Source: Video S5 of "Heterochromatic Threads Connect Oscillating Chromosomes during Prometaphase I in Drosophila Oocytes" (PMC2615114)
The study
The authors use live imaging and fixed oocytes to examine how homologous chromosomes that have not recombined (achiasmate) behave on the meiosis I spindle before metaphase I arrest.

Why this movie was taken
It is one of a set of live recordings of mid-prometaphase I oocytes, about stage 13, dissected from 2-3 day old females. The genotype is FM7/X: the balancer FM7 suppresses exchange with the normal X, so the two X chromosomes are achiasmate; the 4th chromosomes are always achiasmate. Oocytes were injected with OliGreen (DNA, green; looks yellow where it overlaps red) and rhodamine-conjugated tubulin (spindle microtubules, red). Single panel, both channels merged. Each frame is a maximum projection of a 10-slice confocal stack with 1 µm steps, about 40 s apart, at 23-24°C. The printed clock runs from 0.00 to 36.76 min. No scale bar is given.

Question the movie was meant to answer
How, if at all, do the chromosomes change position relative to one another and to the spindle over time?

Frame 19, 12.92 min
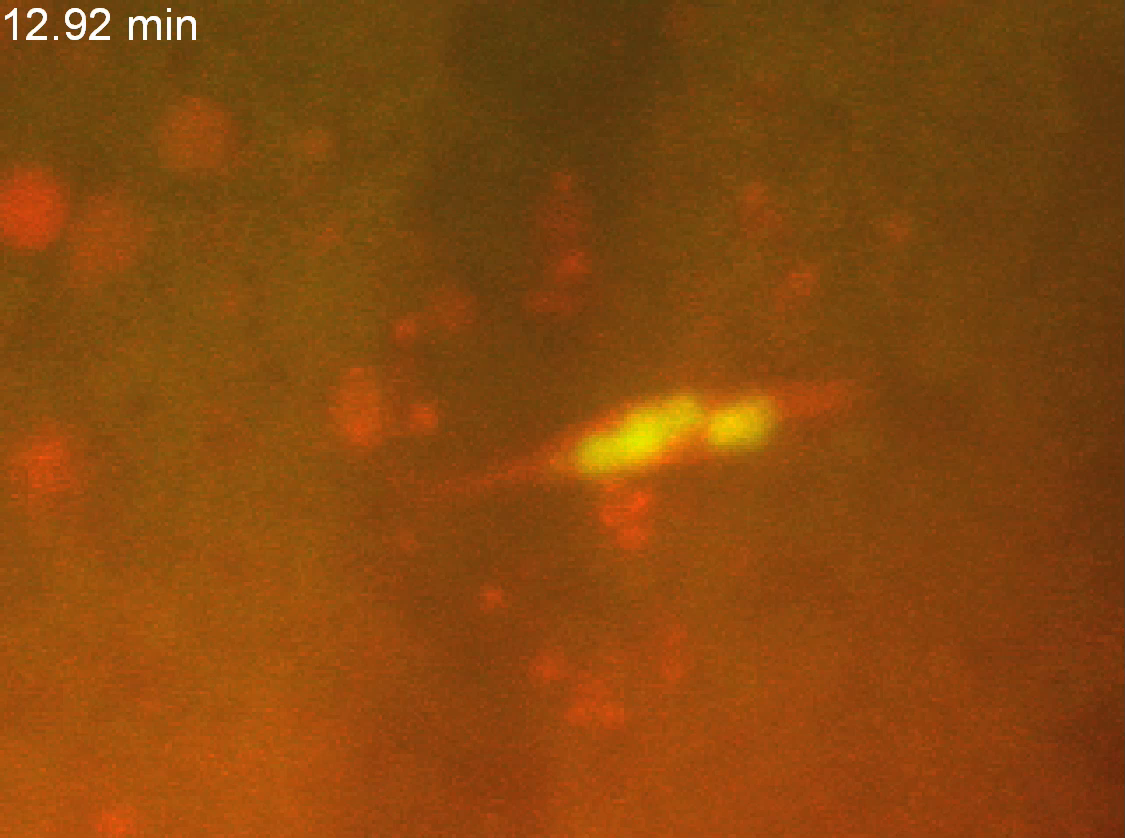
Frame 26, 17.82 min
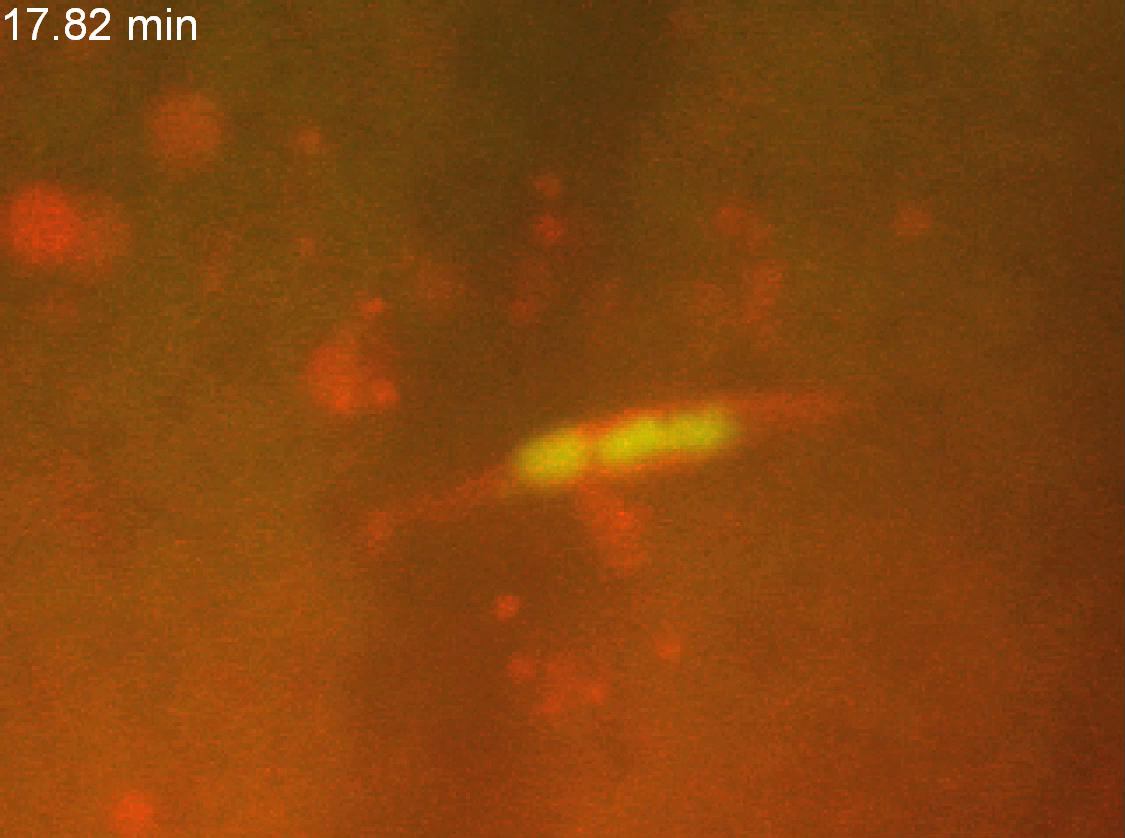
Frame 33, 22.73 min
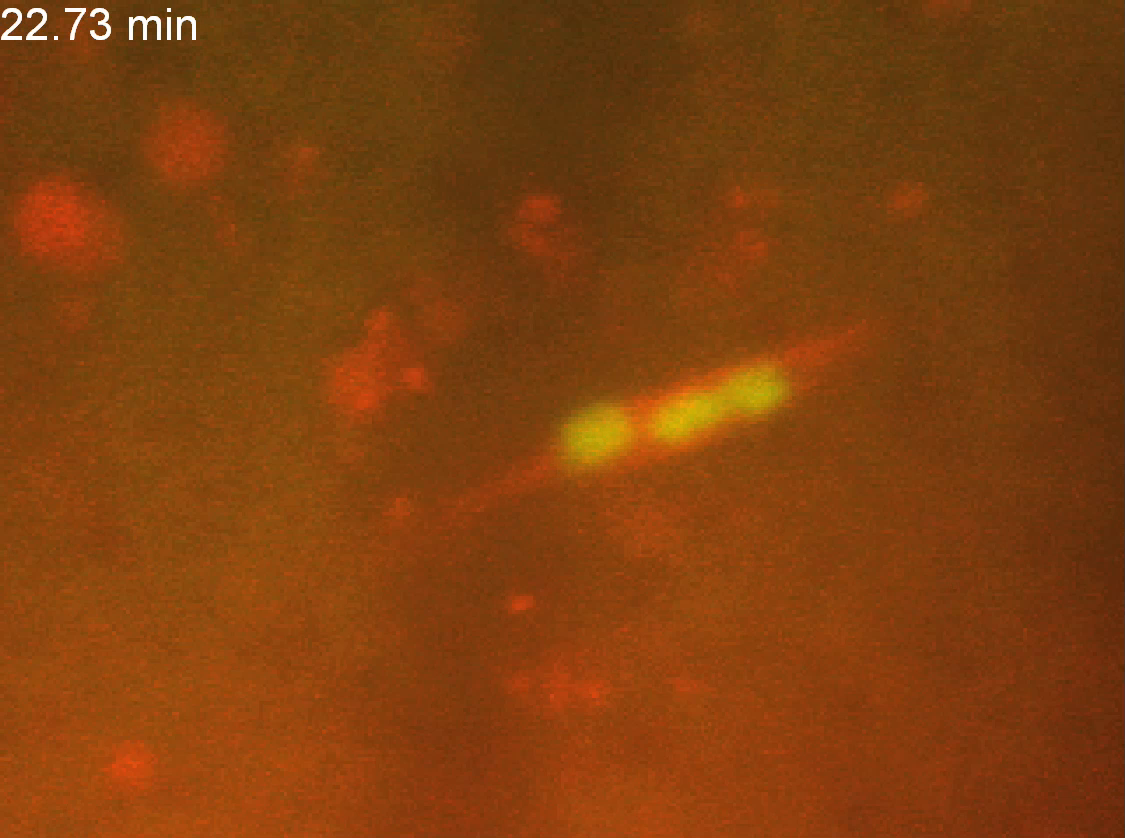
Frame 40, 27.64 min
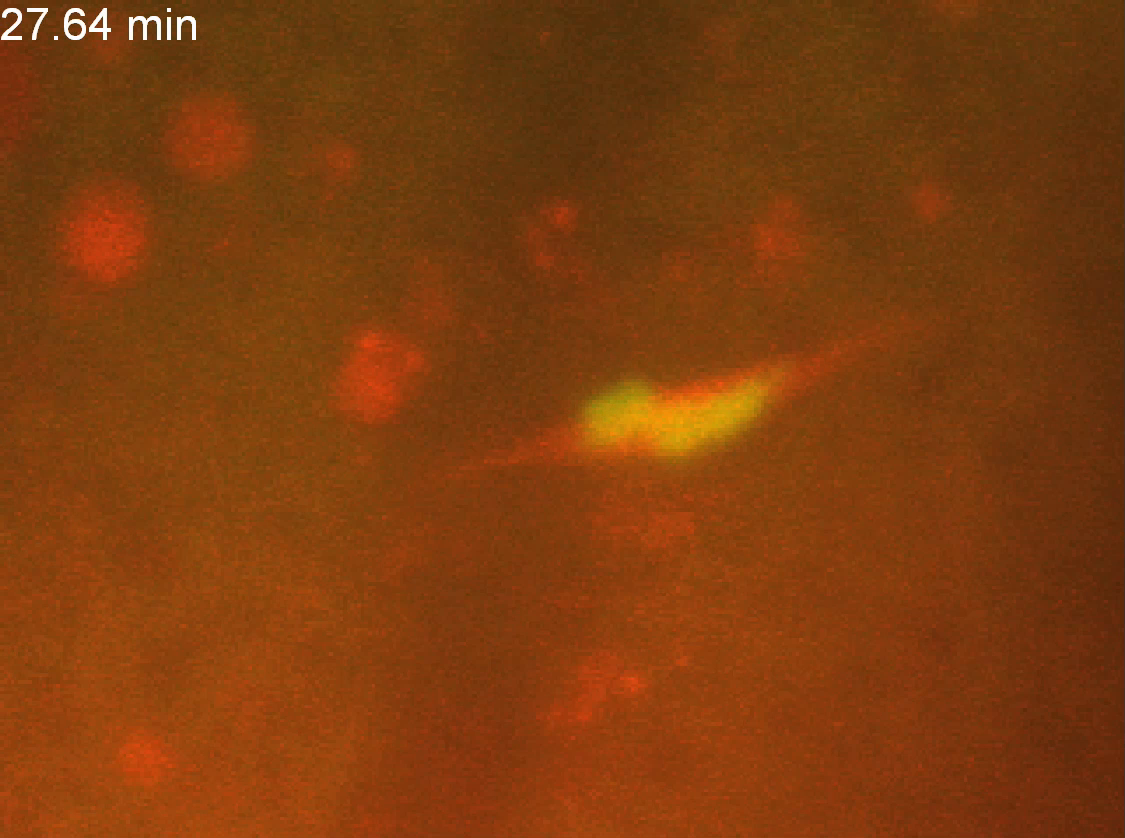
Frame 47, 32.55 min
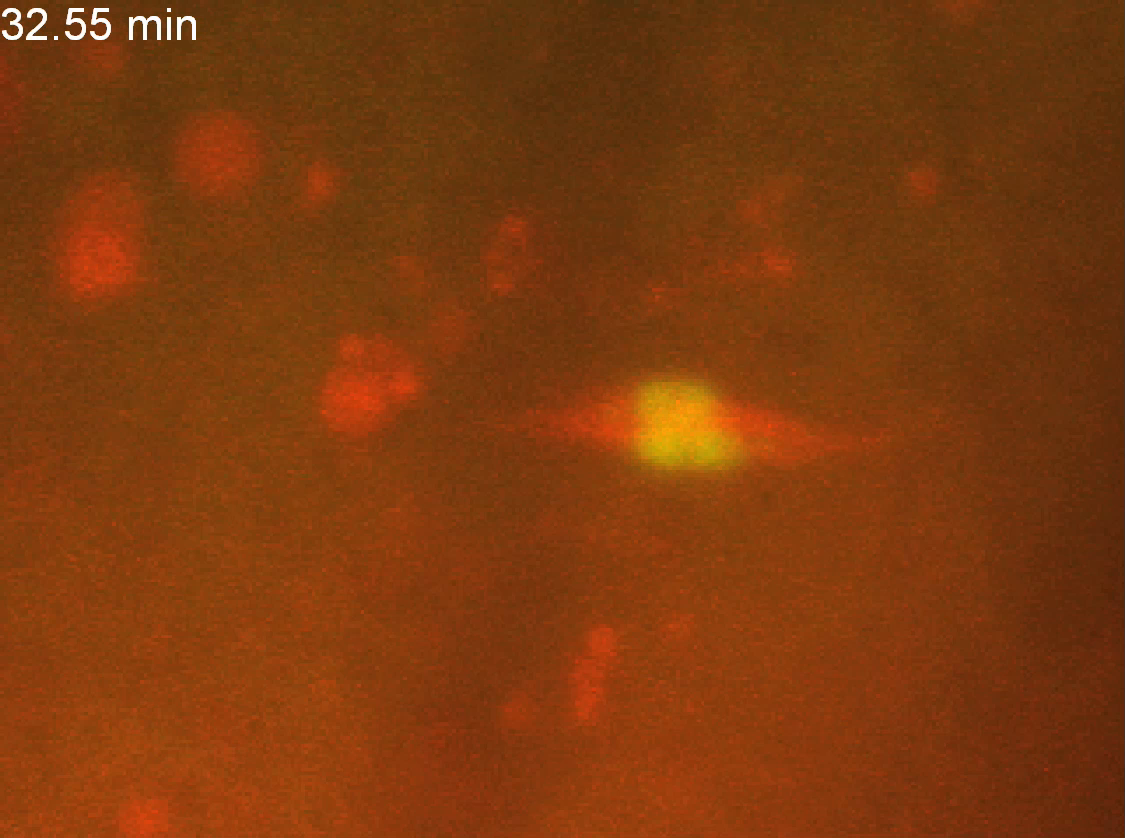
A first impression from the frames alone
Three large DNA bodies line up in single file, suggesting autosomal bivalents may also leave the middle. Seen: DNA resolves into three bodies of broadly similar size along the axis, with the middle and shorter-arm ones only shallowly notched apart. Earlier notes estimate shares near 36, 37 and 27 percent. Established: crossover-linked autosomes are expected to stay near the middle, and single X's should be much smaller than autosomal bivalents. Inference: the row may be two autosomal bivalents and the X pair, so displacement may not be limited to achiasmate chromosomes. The rival reading, two X's flanking the autosomes, fits the sizes poorly but is not excluded because one stain marks all DNA and projection distorts shares.

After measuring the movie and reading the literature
Two autosome pairs slip apart beside X pair
In this fly egg cell the three large DNA bodies in single file are best read as two crossover-linked chromosome pairs that slid out of register plus the joined X pair at one end, an event the source paper already reports as autosomal "slippage" in 11 of 16 such oocytes.

The decisive test, FISH or summed 3D DNA content in this oocyte, cannot be run on a projected movie, so chromosome identities below are inferred.

Before metaphase arrest, a fly oocyte usually holds its two large crossover-linked chromosome pairs, the second and third, side by side in mid-spindle, while chromosomes without crossovers wander. The first reader saw three large DNA bodies in single file and asked whether autosomes had also moved. Very probably they had, and the paper says this happens.

The row is real. Axial profiles resolve three bodies in 14 of 14 frames 26-39, with about 36, 36 and 28 percent of the signal and no saturated DNA; a two-dimensional split agrees in four of five row frames tried. In frames 8-17 a body of 28-31 percent stood apart at right; the right body of the row has that share. The rest, first compact, stretched from about 95 to 150 pixels and resolved into two near-equal parts. Elsewhere single X's measured 9-16 percent and joined pairs about 19-30 percent. So the order is most likely autosome pair, autosome pair, X pair. A single X at each end is off by a factor of two or more.

One detector, run on every opened oocyte, found such rows in S5 (13 of 53 frames) and S7 (23 of 59), but not in S3 (0 of 39), S13, the X/X oocyte (0 of 35), or S4 (1 of 42, at noise level). That is 2 of 4 FM7/X oocytes. X's also leave the middle in S3 and S4, so their leaving is not enough to make a row. Cause is untested.

The paper has a section on this: autosomes "slip" in 11 of 16 FM7/X oocytes with both X's on one side, fully separating in 10, against 9 of 53 X/X oocytes, and it is judged secondary to X movement. Figure 4G shows the S7 row. No figure shows the S5 oocyte; its text mentions only X's returning and then taking opposite sides, which fits frames 48-53 by eye. Figure S2 shows offset central lobes in a nod mutant. The Figure 9 model still draws the autosomes locked in place. A later paper uses "autosomal slippage" for gamma-tubulin mutants.

One lead failed. In S5 the autosomes are most spread after the X pair touches them again, but in S7 they are apart while the X pair is detached and close up after contact.

Observation confirmed; cautious interpretation supported; already in the source paper. Only the DNA shares for this oocyte are added.

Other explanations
(a) Single X - autosomes - single X: expected about 0.12/0.76/0.12, observed 0.36/0.36/0.28 in 14 of 14 frames; about 4%. The paper's sentence that the S5 X's took opposite sides of the autosomes gives no time; it fits frames 48-53, where a small left lobe and right taper flank a compact mass (by eye; tips not measured). 
(b) X pair in the middle: about 3%; the right body matches the earlier separate body in share and position. 
(c) Split autosomal homologs instead of whole bivalents: a homolog would be about 0.17-0.20; no body matches; about 1%. 
(d) Projection, focus or bleaching artefact: under 1%; stable shares, no saturation, S7 repeat. 
(e) Cause, separate from identity: X movement displaces the autosomes (paper's view) or general loss of register in a thin spindle. Not tested here; S3 and S4 show X movement alone is not sufficient.

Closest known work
PMC2615114 (source, opened): same phenomenon, genotype and method, with counts (11/16). Left as new: only DNA shares for the S5 oocyte and its assignment to that class; no new biology.
PMC3154956 (opened, passages; gamma-tubulin, 2011): the term "autosomal slippage" for physically separated chiasmate autosomes; 25/60 and 13/56 mutant versus 2/44 wild-type prometaphase oocytes. Same event, different cause, mainly fixed.
PMC2631148 (commentary, opened, passages): X's on one side and threads; no slippage in the passages found.
PMC4207608 (Top2, opened, passages): no slippage by the words searched.
PMC7202005, PMC4608789: search listing only, not opened.

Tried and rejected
Otsu blob areas cannot split touching bodies; the 255 maxima there are the printed clock. Watershed over-split main f26 and the saturated S3/S4 masses. Spindle midpoints from red are noisy, not used for fine claims. S6 as an independent repeat: rejected. The S7 crop sheet lost the chromosomes by drift after about frame 32; full frames used. A first all-movie detector run gave no output and was rerun on half-size images, with every 2nd or 3rd frame for S3, S4 and S13. Timing lead: tested against S7 and came out against.

